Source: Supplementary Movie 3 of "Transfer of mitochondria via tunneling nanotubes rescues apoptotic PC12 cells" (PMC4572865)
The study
The authors coculture UV-stressed rat PC12 cells with untreated PC12 cells and study the thin membrane tubes (tunneling nanotubes, TNTs) that can connect them, their contents, and whether they affect the stressed cells.

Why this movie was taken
It is live imaging of mitochondria in the coculture. Cells labelled with CellTracker Green (CTG, green) were exposed to UV-C for 90 s, then cocultured with untreated, unlabelled cells for 18 h. All cells were then stained with TMRM (red), a dye for mitochondria, and filmed by time-lapse confocal microscopy at 37 °C. Red and green overlap appears yellow, so CTG identifies UV-treated cells. Grey appears to be transmitted light. Single panel; green is visible in the first frame shown but not in the last. The clock reads 540 s in the last frame; the frame interval is not stated. The scale bar length is not stated for the movie (10 µm in the related figure).

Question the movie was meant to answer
Where is the TMRM signal in and between the two cells, and does its position change over time?

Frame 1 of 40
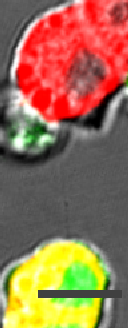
Two PC12 cells with different histories face each other across a cell-free gap. The upper cell is untreated: it carries TMRM but no appreciable CTG. The lower cell was UV-irradiated 18 h earlier, and its CTG, a dye trapped in the cell interior, overlaps TMRM throughout the cytoplasm. TMRM is a cation drawn into mitochondria by their negative inner-membrane potential, which respiration maintains. Both nuclei exclude it, so the stressed cell's nucleus shows CTG alone. UV-C damages DNA and can trigger apoptosis, in which mitochondria commonly depolarise. The stressed cell's strong TMRM signal suggests it still has polarised mitochondria, although the signal is too saturated to compare potentials or resolve most single organelles.

The rounded body against the untreated cell holds patchy CTG and almost no TMRM; it is probably a dying UV-treated cell or its remnant.

Tunneling nanotubes are thin, typically actin-based membrane bridges that in other cells can carry organelles. A very faint line with a small dark speck crosses the gap toward the stressed cell and may be such a tube, but transmitted light alone cannot establish its continuity. No TMRM is evident along it now. The movie tests whether polarised mitochondria enter this space and, if so, which way they move.

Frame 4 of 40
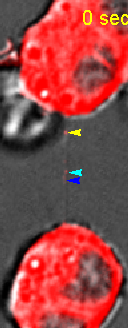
The bridge between the two cells carries TMRM in discrete spots rather than an even fill. One marked spot lies just outside the untreated cell and two sit close together mid-gap, with a fainter one between, all in line with the thin thread that reaches the stressed cell. This strengthens the tunneling nanotube reading. The spots are probably small polarised mitochondria inside the tube, although dye in other small compartments could look similar. Their faintness beside the saturated cell bodies fits very little mitochondrial material per spot.

The clock reads 0 s, so this is the starting arrangement. The opening picture is a held still without a clock, and both cells have changed shape since then, so the spots cannot be said to have just entered the tube; neither their origin nor any direction of travel can be read yet. CTG is absent even from the rounded body, so its channel is probably simply not displayed and the stressed cell has not lost its dye. Without that overlay, the stressed cell's cytoplasm still shows strong TMRM around a nucleus with little signal, supporting retained mitochondrial potential.

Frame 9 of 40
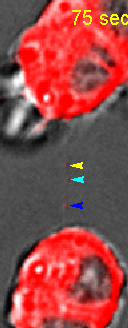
The tube is carrying TMRM-positive spots from the untreated cell's side toward the stressed cell. In 75 s the spot that began beside the untreated cell crosses roughly a quarter of the gap and the leading one about a fifth, while the middle one barely advances beyond the cells' own small shift. The trailing spot therefore closes on the middle one as the leader pulls away. The faintest spot, between the trailing and middle ones, reaches the middle one by 30 s, and another faint companion appears just behind the leader at 60–75 s, either shed from it or previously too dim to see.

Such unequal speeds argue against drift of the whole tube or uniform flow. They suggest that each small polarised mitochondrion is moved separately, probably by motors on cytoskeletal tracks. If the scale bar is 10 µm, as in the related figure, the trailing spot covers about 40–50 nm/s; mitochondria in B-lymphoma nanotubes average about 28 nm/s, with frequent stops (PMC11011538). The motor and track cannot be identified here. No spot has been seen leaving the untreated cell or entering the stressed one, so transfer is still unproven.

The untreated cell also pushes a short TMRM-bearing protrusion over the edge of the rounded body from 30 s, showing active surface remodelling, though nothing shows what the protrusion does there.

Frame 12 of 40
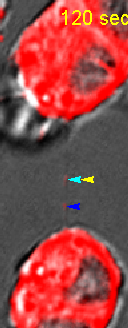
The trailing TMRM-positive spot catches the middle one inside the tube and then stops advancing independently. It covers about an eighth of the gap, mostly by 90 s, slows as it closes, and by 105 s the two cannot be separated. At 120 s they are still together. The middle spot holds its place and is not visibly pushed along, so it may be paused or tethered at a narrow or crowded stretch that holds up the cargo behind. Whether the two mitochondria fused or merely sit closer than the microscope can resolve is unclear.

The leading spot undergoes the same kind of meeting. Its faint companion keeps advancing while the leader stops at 90 s and then slips slightly back toward the untreated cell, and by 120 s the two form one spot. Neighbouring cargoes moving in opposite directions fit separate motor attachments better than flow. A small TMRM-positive stub persists at the tube's base, but no spot clearly leaves it, and none enters the stressed cell.

The TMRM over the rounded body disappears by 90 s and returns by 120 s as a separate patch in a different place, so the untreated cell's protrusion there is short-lived.

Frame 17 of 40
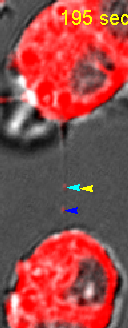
The two cargoes in the tube come apart again, so they had probably not fused but were only too close to resolve. By 135 s, two TMRM-positive spots are distinct. Both creep toward the stressed cell, the trailing one by under a tenth of the gap by 195 s, when it closes on its partner and they merge again. The advance argues against a fixed blockage; brief pauses or loose, independent attachment to a track fit better. Meanwhile the leading spot slips back by about 3% of the gap between 135 and 165 s, pauses, then moves forward about 4% in the last 15 s. The stressed cell's edge hardly moves and the pair advances throughout, so this is a real reversal of that cargo, as when opposing motors compete. With so little net progress by the leader, the pair gains on it.

The untreated cell's side of the tube swells into a tapering base between 165 and 195 s, and a faint thread now runs from it toward the spots. This strengthens the tube's connection to that cell. TMRM enters the swelling, most clearly at 180 s, so the cell is probably extending cytoplasm and mitochondria into it, though no new spot has separated. From 150 s a thin TMRM-bearing process also crosses the far side of the rounded body, touching the untreated cell. Nothing has reached the stressed cell.

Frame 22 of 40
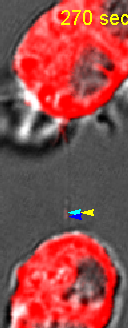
The tube's cargo is now converging near the stressed cell. The TMRM-positive pair travels together, creeping about an eighth of the gap between 195 and 255 s and still showing two touching lobes at 210–240 s, so its members have probably not fused. The leader barely moves relative to the stressed cell. Between 240 and 255 s the pair's TMRM almost disappears and both lobes turn pale in transmitted light. By 270 s TMRM has joined the rear of the leader, about a sixth of the gap short of the stressed cell, while one pale bead remains almost where the pair had been.

One member may therefore have jumped to the leader, by nearly a tenth of the gap in 15 s, and left its partner behind, or both may have jumped and left a swelling in the tube. A burst past slow cargo would fit intermittent motor-driven transport better than bulk flow, but the step itself falls between frames. The leader also loses about half its TMRM by 255 s, so the dimming is more probably a small shift in focus than a loss of potential in one mitochondrion.

TMRM extends into the untreated cell's projection at the tube's base, reaching farthest around 240 s, when it leans toward the rounded body, then shortens and forks. The untreated cell probably keeps mitochondria there within a restless membrane projection, and a second, largely TMRM-free ruffle grows beside it. No new spot leaves the base, and none enters the stressed cell.

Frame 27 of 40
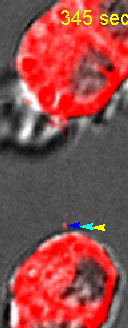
The tube's TMRM-positive cargo has reached the doorstep of the stressed cell. By 285 s the cargo at the front forms one unresolved spot, and it advances another tenth of the gap by 345 s, fastest between 300 and 315 s. That cell's edge hardly moves, so the cargo is approaching it. The spot brightens strongly from 300 to 330 s, to roughly the signal that the leader and the pair carried together at 225 s. This suggests that most of the mitochondrial material now sits in one cluster and has come back into focus, rather than gained potential.

The pale bead left behind the cluster follows about a tenth of the gap back, keeping nearly constant spacing, and shows TMRM itself from 315 s, strongest at 330 s. It is probably a mitochondrion left behind by the pair, whose TMRM had been too dim to see. This shared motion fits a common carrier, but the tube or its membrane being drawn toward the stressed cell is now also plausible.

At 330 s faint TMRM nearly links the spot to the cell margin, yet the spot is still outside at 345 s. The untreated cell's base keeps remodelling without visibly releasing new cargo.

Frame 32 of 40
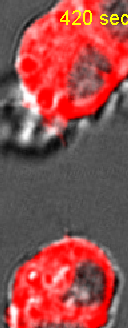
The stressed cell appears to take in the mitochondrial cargo from the tube. The clustered TMRM-positive spot creeps closer through 375 s, touches the cell margin at 390 s, and by 405 s is no longer separate from the cell's own signal. Because it moves steadily toward the edge before vanishing there, delivery is more likely than depolarisation or loss of focus. Still, the saturated cytoplasm hides its fate, so docking at the surface or fusion with the resident mitochondria cannot be told apart.

The trailing bead follows it in. Its TMRM fades after 345 s, but it stays visible as a pale body closing on the margin through 375 and 390 s and rests just outside the arrival site at 405–420 s. The short stub there is therefore probably this second cargo, and faint TMRM shows at its foot again by 420 s. The mid-gap is now free of TMRM spots and only traces of the thread can be made out, so the tube may be emptied but intact, or reeling in; the bead and cluster arriving in step would suit either.

The untreated cell's base sharpens into a thin TMRM-bearing spike by 405–420 s, perhaps new cargo entering the tube, but nothing has separated from it.

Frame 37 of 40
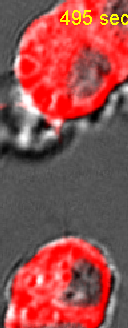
The last trackable TMRM-positive cargo appears to reach the stressed cell. TMRM in the bead at its margin is strongest at 435 s, then merges with the cell's own signal by 450 s, and the pale bead itself fades from 450 s. This fits a second, smaller mitochondrial delivery, although loss of potential or withdrawal of the stub could also remove the signal.

A faint dark thread still rises from the arrival site through 495 s. At least part of the tube therefore probably remains, which weakens complete reeling-in, but its continuity across the gap cannot be confirmed.

The untreated cell holds its TMRM-bearing base as a narrowing cone whose fine tip reaches out again at 465 s and then shortens, without shedding a spot, so no new cargo is seen entering the tube. The thin TMRM-bearing process across the rounded body, visible earlier around 150–225 s, shows clearly again and becomes more continuous from 465 s. Mitochondrial patterns inside the stressed cell keep shifting, but the arrivals cannot be followed among the resident mitochondria, and any benefit remains untested here.

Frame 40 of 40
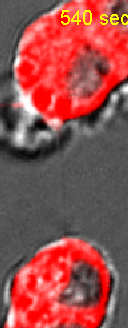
The untreated cell draws its TMRM-bearing material back from the tube's base, so this transport episode ends without a visible new shipment. The fine tip shortens and fades from 495 to 540 s, leaving a blunter cone, and no spot separates from it. The cell is probably retracting the projection or pulling its mitochondria back, although a slight focus change could dim so thin a tip.

The tube probably persists: taking these last frames together, a faint thread can be followed from the arrival site across about half of the gap, though its join to the untreated cell cannot be seen. At 510 s alone, two barely visible TMRM specks lie along this line near the stressed cell. They may be small cargo still in the tube, but they last one frame, so neither a direction nor a return can be read. Across the movie, every trackable cargo's net movement was toward the stressed cell, despite the leader's brief backward slip, consistent with delivery of polarised mitochondria in that direction, though their departure and final entry were never directly resolved.

The thin TMRM-bearing process over the rounded body persists through all these frames, so it is probably a real cell extension, but its destination lies out of view.

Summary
An untreated PC12 cell and a UV-stressed neighbour, marked by CTG in the opening still, appear joined by a thin tunneling nanotube carrying small TMRM-positive cargo, probably polarised mitochondria. At 0 s, several spots already lie in the tube. By 75 s they move toward the stressed cell at unequal speeds. The trailing spot catches the middle one by 105–120 s, separates at 135 s and rejoins it by 195 s; the two then travel as a barely resolved pair. The leader gains a faint companion, stops, slips back slightly before 180 s, and moves on. By 270–285 s at least part of the pair has joined it, leaving a pale bead behind.

The cluster touches the stressed cell at 390 s and becomes indistinguishable from its cytoplasm by 405 s. The bead follows at a nearly constant distance and probably arrives by 450 s. Meanwhile, the untreated cell pushes TMRM-bearing material into the tube's base, farthest around 240 s and again at 405–480 s, then withdraws it by 540 s without a visible new shipment. Stop-and-go movement with a reversal suggests motor-driven transport along a cytoskeletal track, although late motion could include the tube being drawn in.

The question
The movie answers this partly. TMRM fills the cytoplasm of both cells outside their nuclei and also occupies discrete spots in the tube between them. Spot position clearly changes: net movement is from the untreated toward the UV-treated cell (frames 4–31, 0–405 s), with pauses, catching up and one small backward slip. Frames 9, 22 and 32 show the progression; by frame 40 the gap holds no resolved spot, after two faint specks at 510 s that cannot be tracked.

Departure from the untreated cell is never seen, and entry is inferred because the stressed cell's saturated signal hides the cargo. TMRM stains both cells, so it cannot prove donor origin. One pair cannot establish a general direction or any rescue.

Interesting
1. Cargoes meet, separate, reverse briefly and travel together. They may use separate motors, then become tethered or share a carrier. I am confident of the unequal motion, but not of its mechanism. In B-lymphoma nanotubes, similarly saltatory mitochondria use kinesin on microtubules and myosin VI on actin (PMC11011538), and nanotubes of stressed PC12 cells have been reported to contain microtubules (PMC5485076). Faster, higher-resolution imaging with actin and microtubule labels, plus acute inhibition of either track, would test this.

2. The untreated cell's tube base swells, forks and retracts without releasing a resolved spot. The base could act as a gate that limits mitochondrial loading. Confidence is moderate for the remodelling and low for gating. Membrane and matrix-targeted mitochondrial labels, followed in three dimensions over longer periods, would show whether cargo pauses or is pulled back.

3. The stressed cell holds strong TMRM before the visible arrivals. It may have kept its own potential after UV, or already received mitochondria. Retained potential is likely: in related work 90 s of UV-C made only about 13% of PC12 cells apoptotic at 24 h (PMC5485076), so many irradiated cells need no rescue to look polarised at 18 h. Its source here is still unknown. Photoconvertible mitochondria in untreated cells only, unsaturated TMRM with an uncoupler control, and UV-treated cells cultured alone would distinguish these.

